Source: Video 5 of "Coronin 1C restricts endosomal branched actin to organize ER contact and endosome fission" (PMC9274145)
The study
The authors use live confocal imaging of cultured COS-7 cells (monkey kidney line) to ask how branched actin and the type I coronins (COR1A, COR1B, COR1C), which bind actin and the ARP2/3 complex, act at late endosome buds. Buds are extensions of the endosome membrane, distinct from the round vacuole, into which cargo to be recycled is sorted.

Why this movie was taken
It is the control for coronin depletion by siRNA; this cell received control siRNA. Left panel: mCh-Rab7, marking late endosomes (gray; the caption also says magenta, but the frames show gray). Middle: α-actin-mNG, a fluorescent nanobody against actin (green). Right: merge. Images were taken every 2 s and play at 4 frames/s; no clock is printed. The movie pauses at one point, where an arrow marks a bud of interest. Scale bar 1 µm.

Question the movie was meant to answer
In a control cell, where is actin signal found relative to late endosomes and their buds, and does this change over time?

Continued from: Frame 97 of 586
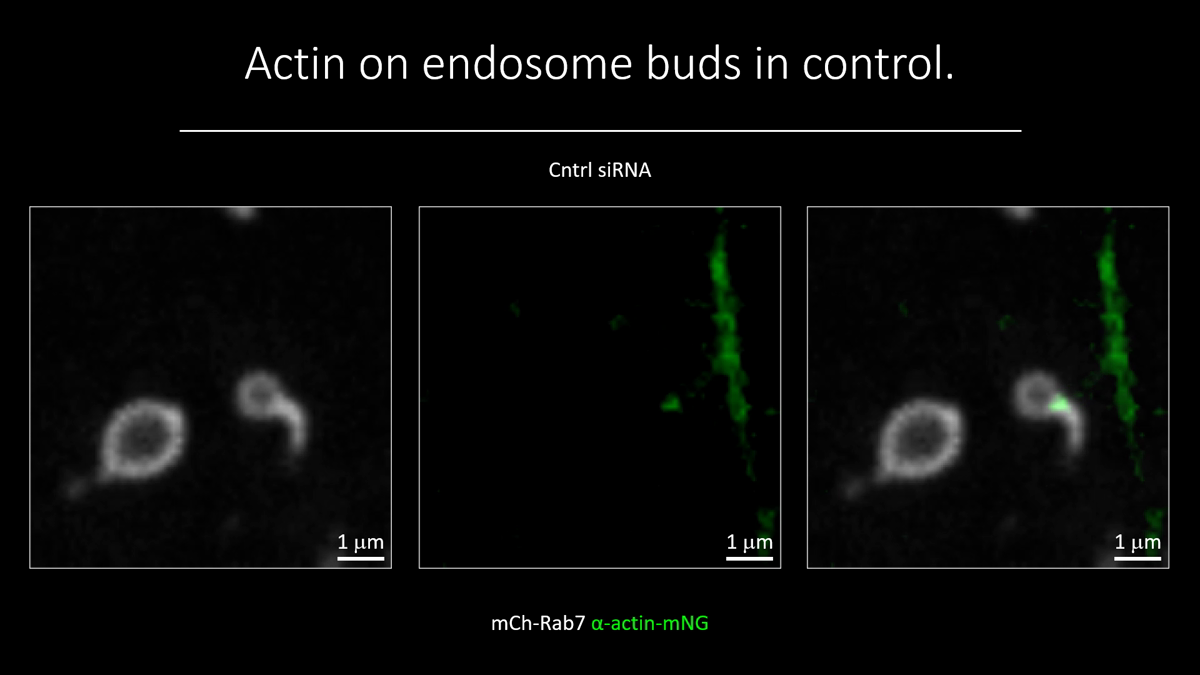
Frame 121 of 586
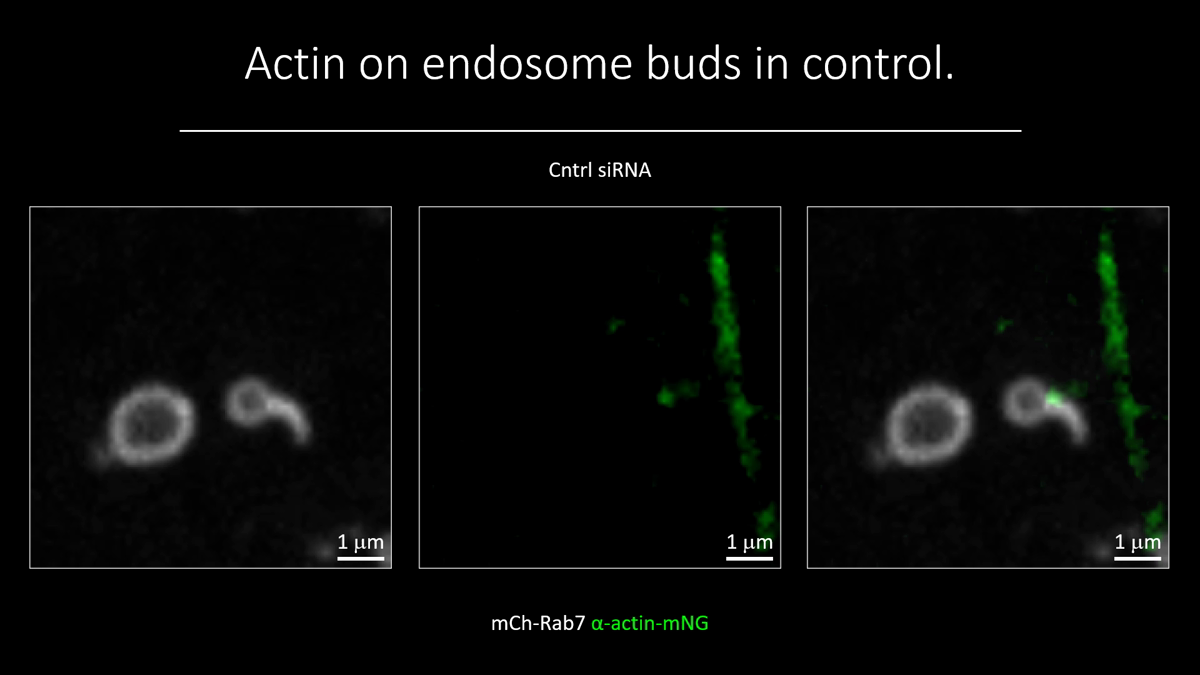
The small vacuole's bud keeps actin at its neck, and the arm facing the bundle has regrown. It first became prominent, almost reaching the bundle, then shortened and dimmed to a faint lobe, while the core stayed at the neck with little change in brightness. This recurrence suggests repeated assembly and disassembly from a lasting site, although filaments moving through focus could contribute. The arm again forms no lasting connection to the bundle. The bud's shaft swings outward with its neck still bridged in Rab7, so it has not been cut off. A dim Rab7 body appeared about 1 µm beyond the bud's tip and was gone from there 2 s later. The bud did not shorten or lose measurable Rab7, so this was probably a passing endosome, though a small tip fragment cannot be excluded.

The large vacuole's tubule seemed to part for a single 2 s image: the vacuole became round, and Rab7 in the gap fell almost to background while the dim swelling stayed as bright as before. The swelling then lay back against the vacuole, which again has a short, faint stub on that side. A link thinned below detection and then recoiling would explain this, as would fission followed by renewed contact, so fission is not established. No actin is detectable there at any stage.

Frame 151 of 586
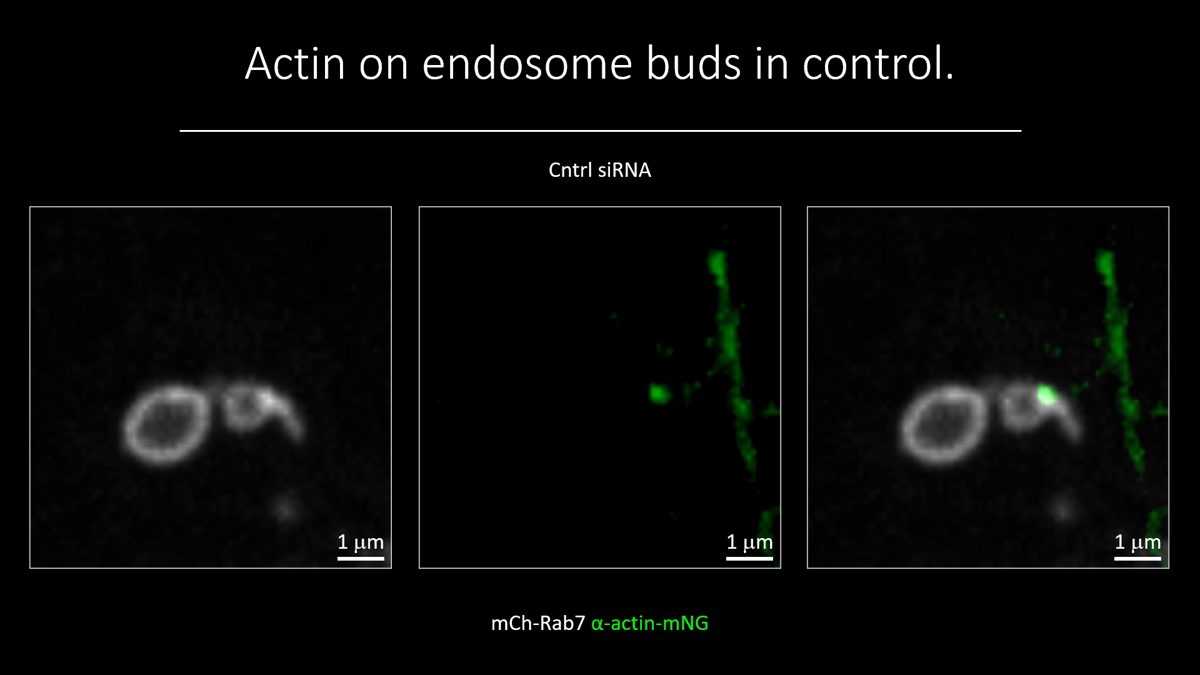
The small vacuole's bud rebuilds a compact actin patch at its neck after the actin there briefly became weak and diffuse. While the patch was dim, its arm had spread into a ragged, broken network reaching close to the bundle. The arm then separated from the patch and broke into fading specks as the neck punctum brightened to one of its strongest levels so far. Arm loss and core growth together fit filament turnover around a fixed assembly site, though focus could contribute to the brightening. Rab7 is now also bright at the neck, and the bud remains attached.

The large vacuole has lost the stub on its far side, by reabsorption, fission or loss of focus. It was then drawn to a point toward the small vacuole and moved closer, with a faint Rab7 bridge now spanning the gap. This suggests a renewed tether or tubule pulling the two together. No actin marks this bridge, so detectable actin stays selective for the bud's neck rather than for every narrow Rab7 connection.

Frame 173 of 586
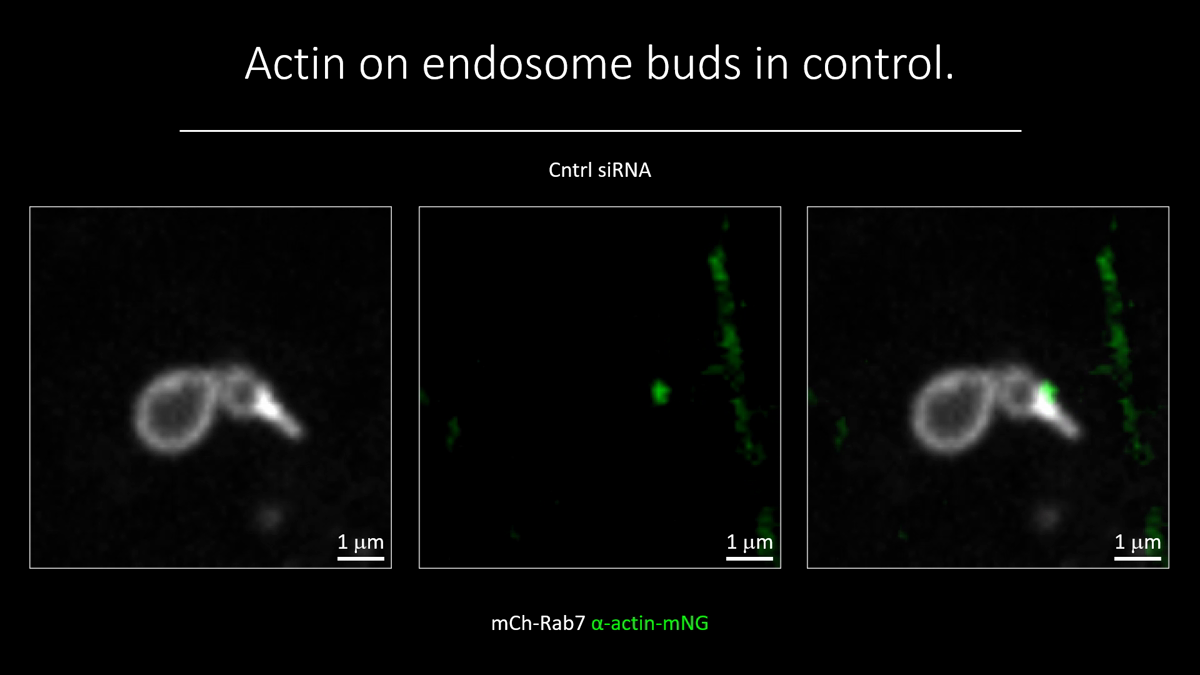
The large and small vacuoles have come together. The large vacuole closed the gap early on and is now teardrop-shaped, its narrow end against the small one with Rab7 signal continuous across the junction. This supports the pulling-together I proposed, by a shortening tubule or tether, or by motors. The two lumens still look separate, so the vacuoles have not fully fused; docking or a narrow membrane connection would look the same. No actin appears at this junction, although it is now a broad contact.

The small vacuole's bud stays attached and its shaft has straightened, while Rab7 has become much brighter from the neck into the shaft. Membrane may be gathering there, but a tilt into focus could also do this. The actin patch remains at the neck, now more to the side facing the bundle than over the brightest Rab7. Its arm briefly regrew, nearly reaching the bundle, then was lost while the core persisted, which again fits turnover around a lasting assembly site.

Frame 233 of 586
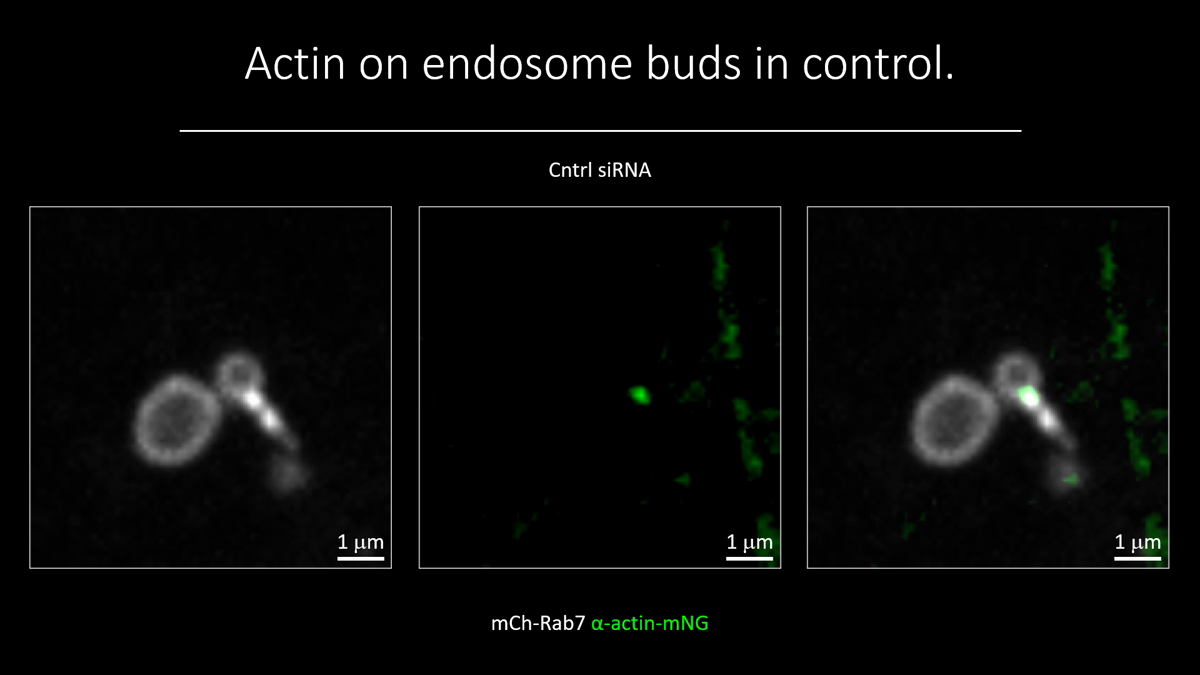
The small vacuole's bud lengthens by roughly half a micrometre as another endosome travels along it, while its actin patch stays compact at the neck. A dim endosome crossed the actin bundle, lay against the small vacuole, then appeared as a haze along the bud's outer side, next as a dim bulb beside its tip, and finally as a rounded body just beyond the tip. The small lower endosome already near there suddenly became about three times brighter in total Rab7, close to the incomer's own amount, so the incomer probably slid along the bud and then joined, covered or replaced it. The bud's shaft bent, straightened and stretched into a beaded form as this happened, so contact with the moving endosome may have pulled it out, though motors on the bud or tilt would look similar.

The neck patch brightened by about a third for one image while the incomer lay against the vacuole, then fell back; a link between the two is only a guess. Actin now sits more directly over the neck, with no arm, and does not mark the dimmer stretch between the beads. A loose actin cluster lies in the space between neck and bundle, separate from the patch. The large vacuole has rounded up while still touching the small one, so pulling has probably eased and full fusion has not occurred. Their contact still lacks detectable actin.

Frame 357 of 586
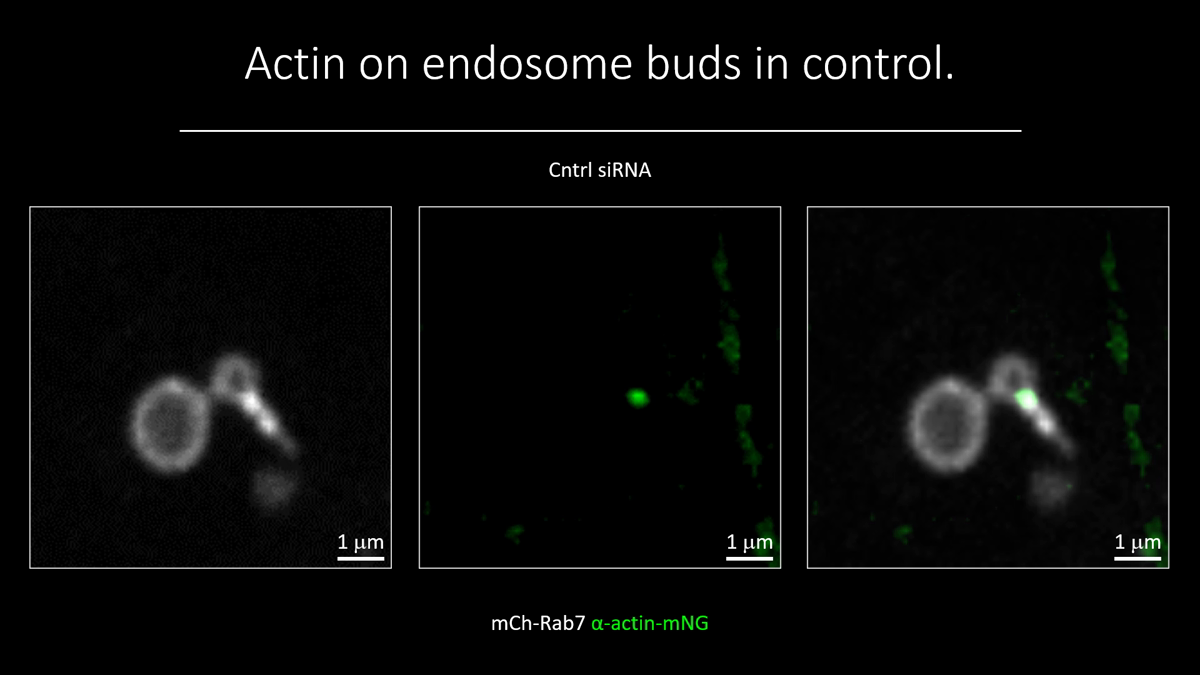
The small vacuole's bud keeps its actin patch on the neck, and the authors' arrow singled out this site during the pause. The patch is a compact, rounded punctum, about 0.3 µm long, over the Rab7-bright neck. It does not extend to the second bright site or the dimmer tip, so detectable actin stays confined to one part of a still-attached bud. The movie is paused for most of this interval, so the unchanged bud and patch there say nothing about how stable they are.

The real changes came in a single 2 s step before the pause and were small. The endosome beyond the bud's tip shifted slightly away and nearly lost its actin speck, so any contact with the tip is loose and that speck was probably not a stable patch. The large vacuole lengthened slightly but still meets the small one through a short Rab7-positive junction. Docking or a narrow membrane link remains possible, and this junction still carries no detectable actin.

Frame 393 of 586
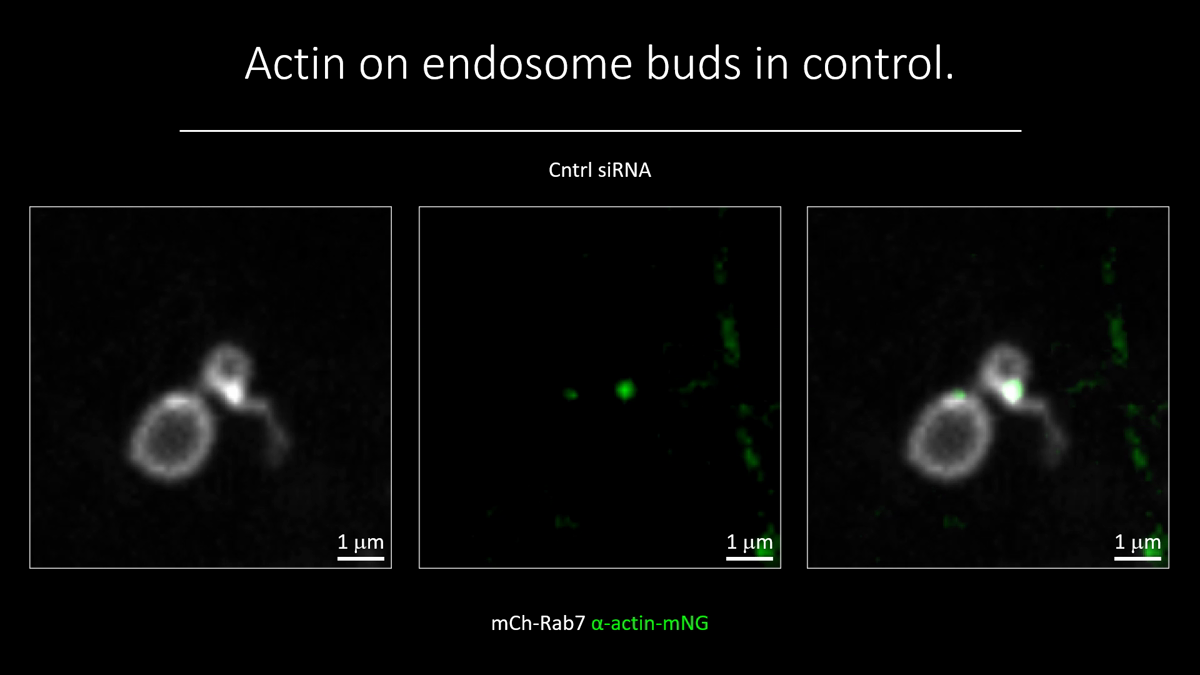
The small vacuole's bud is being reshaped beyond its neck while its actin patch stays in place. The beaded shaft first shortened within 2 s into a compact, Rab7-bright mass beside the patch, then a dim bulb swelled from its outer side, and finally a thin, curved tubule with a faint, wider end extended from it. Loss of pull on the tip followed by renewed motor pulling would explain this, though tilt could also change the shaft's apparent length. The shaft shortened as the endosome beyond its tip moved off, which fits that endosome having helped to hold the tip out.

That endosome then travelled nearly 1 µm in one 2 s step, leaving a fainter Rab7 spot between itself and the bud. The spot could be a piece of the bud's dim tip, a fragment of the endosome, or the smaller endosome that lay there before, so fission is not established. The thin tubule carries no detectable actin, so actin remains selective for the neck.

The large vacuole now has a small actin punctum over a Rab7-bright spot on its rim, after only a faint trace earlier. This may be a new assembly site, but whether it lasts or marks a bud is still unknown.

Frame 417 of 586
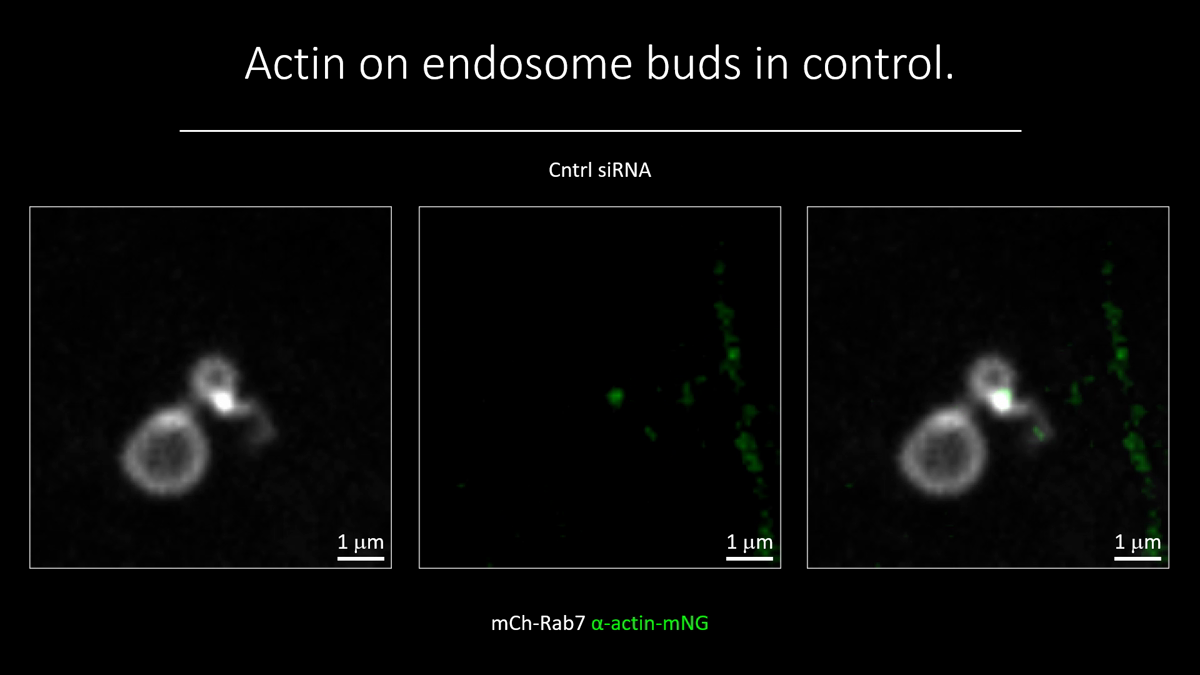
The small vacuole's bud draws back its thin tubule while its actin patch remains at the Rab7-bright neck. The tubule first swung outward, then shortened and dimmed to a short hook with a faint, wider end. Easing of the pull on its tip, or a turn out of focus, would explain this; its Rab7 signal still runs to the neck, so there is no sign of fission. The neck patch falls to about half its brightness by the end while Rab7 at the neck stays bright, so filaments are probably being lost faster than they are replaced, though it has been as weak as this before.

A weak actin speck now lies over the outer tubule and seems to stay with it as it shortens. This weakens my statement that actin is selective for the neck: it may be a second assembly site farther along the bud, though stray filaments nearby are similarly faint.

The large vacuole's rim actin nearly vanished, returned as a broader patch, then was lost, all within about 6 s, while the Rab7-bright rim beneath it persisted. Brief bursts of assembly or focus changes would fit, so the rim has not shown a lasting patch like the neck's.

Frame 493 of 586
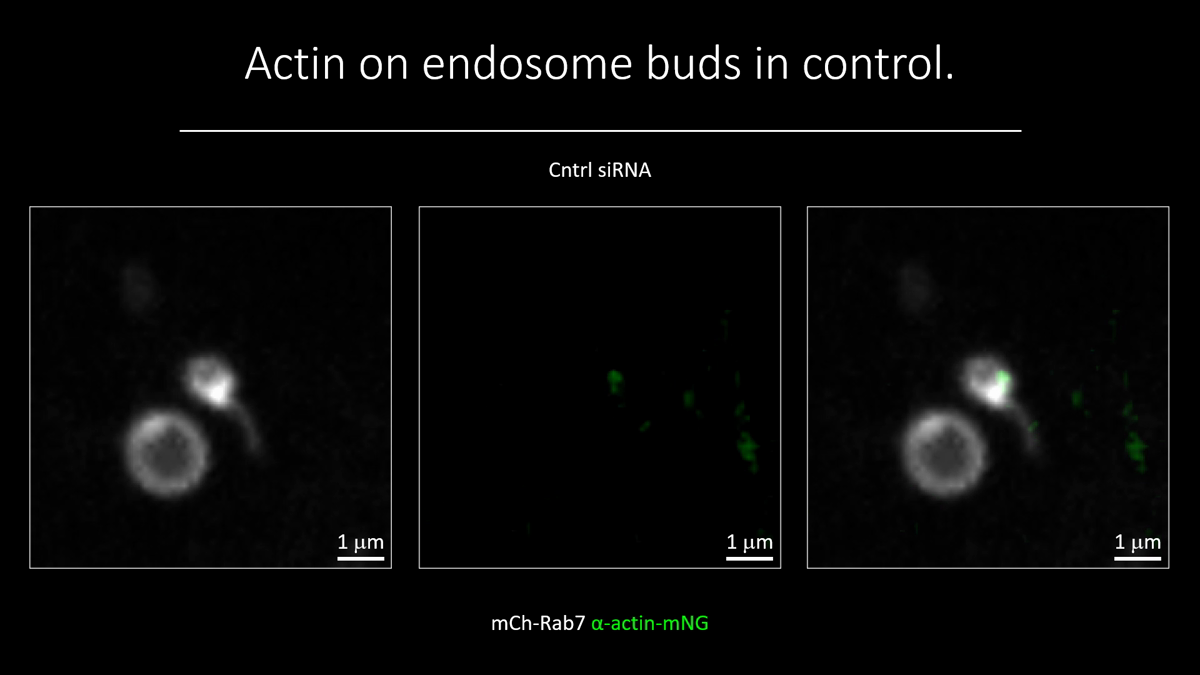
The small vacuole's bud loses nearly all its detectable neck actin for about 10 s, then regains it, while remaining attached. The patch fades until little is left, then returns as a compact punctum, about half as bright as the patch before its decline, on the side of the neck facing the bundle. The neck stays bright in Rab7 throughout, so this membrane domain outlasts its actin and has not left the focal plane. The bundle keeps dimming while the patch returns, so bleaching or a uniform loss of signal cannot explain the recovery; disassembly and renewed assembly at a lasting site fit best. A small local shift in focus could still contribute.

The bud's outer part first shrinks to a dim bulb, then re-extends as a thin tubule, probably pulled by motors. A faint Rab7 body appears for one image beyond its tip, but could be a passing endosome, so fission is unproven. The weak actin speck on the tubule recurs, modestly supporting a second site.

The large vacuole's rim actin flickers and is lost. It extends a dim Rab7 projection along the small vacuole's side, then is drawn to a point toward it while a short stub forms briefly on its far side. By the end both are gone and it has rounded up and separated. That favours docking or a tether over fusion, and the parting shows no actin.

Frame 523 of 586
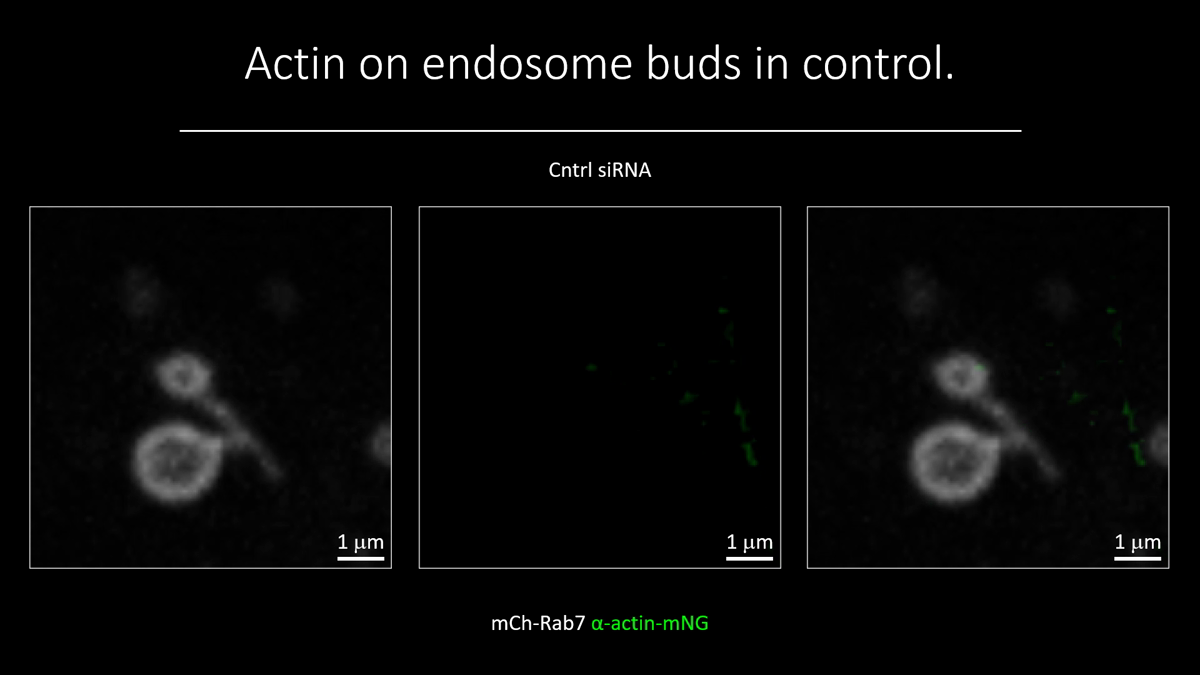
The small vacuole's bud is being drawn out into a long tubule but stays joined to its vacuole. The tubule first straightens and lengthens, then the Rab7-bright mass at its base spreads into a cone and thins into the shaft, leaving the tubule's tip about 3 µm from the vacuole's centre. The vacuole is now a nearly even ring, and the membrane that joins it to the tubule is as bright in Rab7 as the tubule's own shaft, with no gap. Motors pulling neck membrane into the tubule would explain this, and nothing shows fission.

The neck actin dims, recovers as a compact punctum, then shrinks to a faint speck as the neck thins. The speck stays on the vacuole's rim, beside the neck, so the patch may be anchored more to the vacuole side than I described. Its loss could reflect disassembly or focus. The weak speck on the tubule also disappears.

The large vacuole is drawn to a point that now touches the tubule's shaft, without detectable actin. Tethering or a membrane link would fit, and could make the tubule appear to belong to either vacuole.

